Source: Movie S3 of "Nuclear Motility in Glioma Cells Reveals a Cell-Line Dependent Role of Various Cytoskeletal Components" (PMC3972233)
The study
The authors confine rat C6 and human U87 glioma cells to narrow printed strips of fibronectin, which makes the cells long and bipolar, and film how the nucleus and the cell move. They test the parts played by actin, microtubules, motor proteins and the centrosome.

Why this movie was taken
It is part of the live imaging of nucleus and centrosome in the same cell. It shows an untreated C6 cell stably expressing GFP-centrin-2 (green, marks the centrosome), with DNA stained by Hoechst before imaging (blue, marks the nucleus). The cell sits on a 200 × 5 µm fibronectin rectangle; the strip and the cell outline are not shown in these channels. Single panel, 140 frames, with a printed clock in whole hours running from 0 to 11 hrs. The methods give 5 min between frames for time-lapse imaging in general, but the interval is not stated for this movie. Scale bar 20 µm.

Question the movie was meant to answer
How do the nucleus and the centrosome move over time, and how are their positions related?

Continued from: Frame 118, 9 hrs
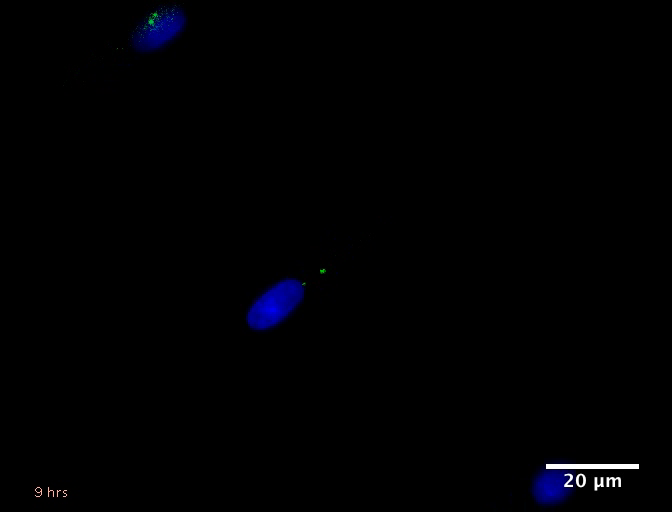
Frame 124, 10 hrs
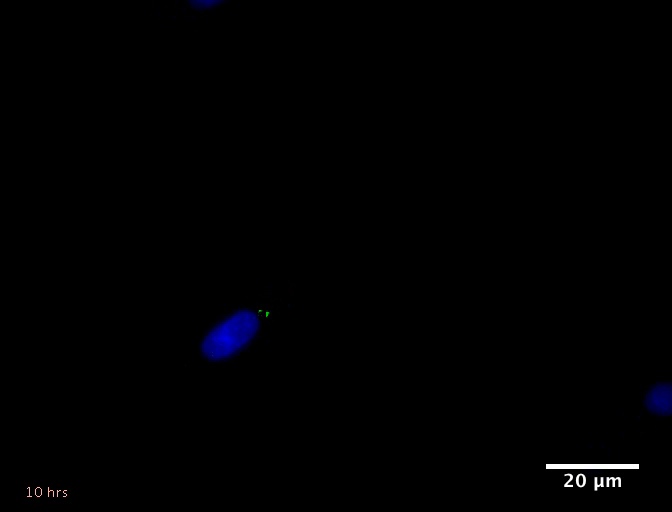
The nucleus now advances in bursts while its centrosome follows more continuously, re-forming the close trailing arrangement seen before the breakaway. The nucleus hesitates, edging back slightly if at all, then takes three steps of about 4 µm separated by near-halts, covering almost 12 µm. The centrosome moves about 1.5–4 µm in every frame, 15 µm in all. Its lag drops from over 12 to about 8 µm during the first halt, grows to nearly 11 µm with the next nuclear step, then stays around 8–9 µm.

A dynein–microtubule link that gives during nuclear steps and shortens between them would produce this, though rear contraction could carry the centrosome forward too. The intermittent steps suggest bursts of force on the nucleus, perhaps actomyosin contraction or motors engaging and slipping.

The second GFP-centrin-2 spot draws to within about 2 µm of the main one and stays there, changing its orientation. This favours a reunited centriole pair, not yet excluding a satellite. Both neighbouring nuclei move steadily the opposite way, so stage jumps do not explain the steps.

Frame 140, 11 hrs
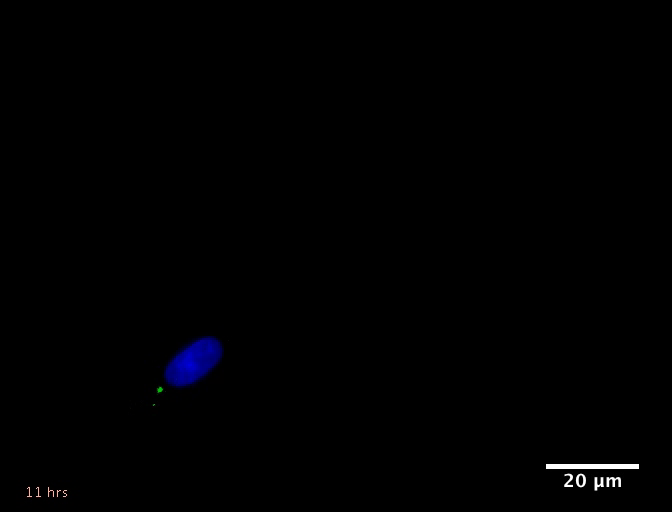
The centrosome catches up with the slowing nucleus and passes to its other side, and the nucleus then turns back along the strip, so the centrosome again lies behind the direction of travel. The nucleus first goes on about 6 µm with the centrosome about 8 µm behind its centre. It then creeps about 10 µm further while the centrosome, moving faster, slides over or under its rear half, cutting its lag to between 4 and 5 µm and shifting about 2 µm toward one flank.

GFP-centrin-2 is then almost undetectable for about 25 min, although the nucleus stays sharp, probably because the centrioles leave the focal plane; the middle of the passage is unseen. A faint spot reappears over the former leading half as the nucleus starts its return of about 7 µm. The bright centrosome is next seen about 9 µm from the nuclear centre, beyond the former leading pole, with a second spot about 3.5 µm farther out. If these are the same centrioles, the centrosome advanced about 28 µm. The chromatin pattern keeps its orientation, so the nucleus has not turned end over end.

At 2 and 6 hrs the nucleus turned toward its centrosome; now it moves away from it. Dynein pulling toward the centrosome cannot drive this retreat, so actomyosin or motors on other microtubules probably do. The neighbours have left view, so drift cannot be checked for the reversal.

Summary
The nucleus of this C6 glioma cell shuttles over about 100 µm along the strip axis without gross shape change or turning end over end, while its GFP-centrin-2-marked centrosome follows loosely. The nucleus first moves away from its centrosome, reverses at 2 hrs, runs back with the centrosome mostly trailing from 4 hrs, reverses again at 6 hrs, and turns once more at 11 hrs. Its speed varies from near-halts to roughly 70 µm/h at 9 hrs. The centrosome usually lags in fast nuclear runs and catches up afterwards: separation grows to over 16 µm at 9 hrs, then shrinks to between 4 and 5 µm late in the tenth hour, as the centrosome slides over or under the nuclear rear.

The simplest reading is a slack, changeable link, probably microtubules with envelope-bound dynein, alongside forces acting separately on nucleus and centrosome. Actomyosin contraction, motors on microtubules ahead of the nucleus, or whole-cell crawling could supply the drive, but none is visible here. In the paper's Movie S1, C6 bodies shuttle along similar strips, some while thin processes still span most of the strip, so sliding inside a stretched cell is plausible here too. Opposite movement of neighbouring nuclei argues against stage drift during several runs.

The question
Nucleus and centrosome travel the same route over the long term but do not hold a fixed order or spacing. The centrosome trails in most runs: beyond the pole at 0 hrs, over the nuclear rear at 5 hrs and outside it at 9 hrs. It lies over the front half at 3 hrs, and by 11 hrs it is past the opposite pole. The nucleus turned toward it at 2 and 6 hrs, but moved away from it at 11 hrs, so its position does not predict nuclear direction.

The movie answers the positional question clearly for this one cell, apart from about 25 min around the last turn when the centrosome is not detected. It does not show mechanism. A review of other cells suggests that nucleus and centrosome each seek a central position, the nucleus mainly through actin and the centrosome mainly through microtubules [PMC7348834], which would allow such loose coupling.

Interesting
1. The centrosome retreats about 2.5 µm at 8 hrs while the nucleus pauses. A rearward pull may act on it, perhaps cortical dynein or actin flow. The movement is clear but brief, the cause a guess. Imaging microtubules and actin with the cell outline, then cutting microtubules behind the centrosome, would test it.

2. A second GFP-centrin-2 spot lies up to about 5 µm from the main one at 9 hrs, nears it at 10 hrs, and a second spot is again apart at 11 hrs. One centriole may roam and bind the nucleus separately. Confidence is moderate, because satellites or aggregates remain possible; extra centrin-2 foci away from the centrosome are known in other cultured cells [PMC3698172]. Staining for centriole and pericentriolar proteins after filming would decide.

3. The nucleus reverses at 2, 6 and 11 hrs, about 4 and 5 h apart; the first and last turns lie about 14 µm from each other, so they do not mark one exact point. The cell may repolarise periodically, or meet its strip's end. Cell bodies in Movie S1 also turn every few hours, some at the strip end and some short of it, so the end is probably not the only cue. Confidence is low with three turns here. Longer movies showing cell ends and myosin, on strips of different lengths, would separate these.

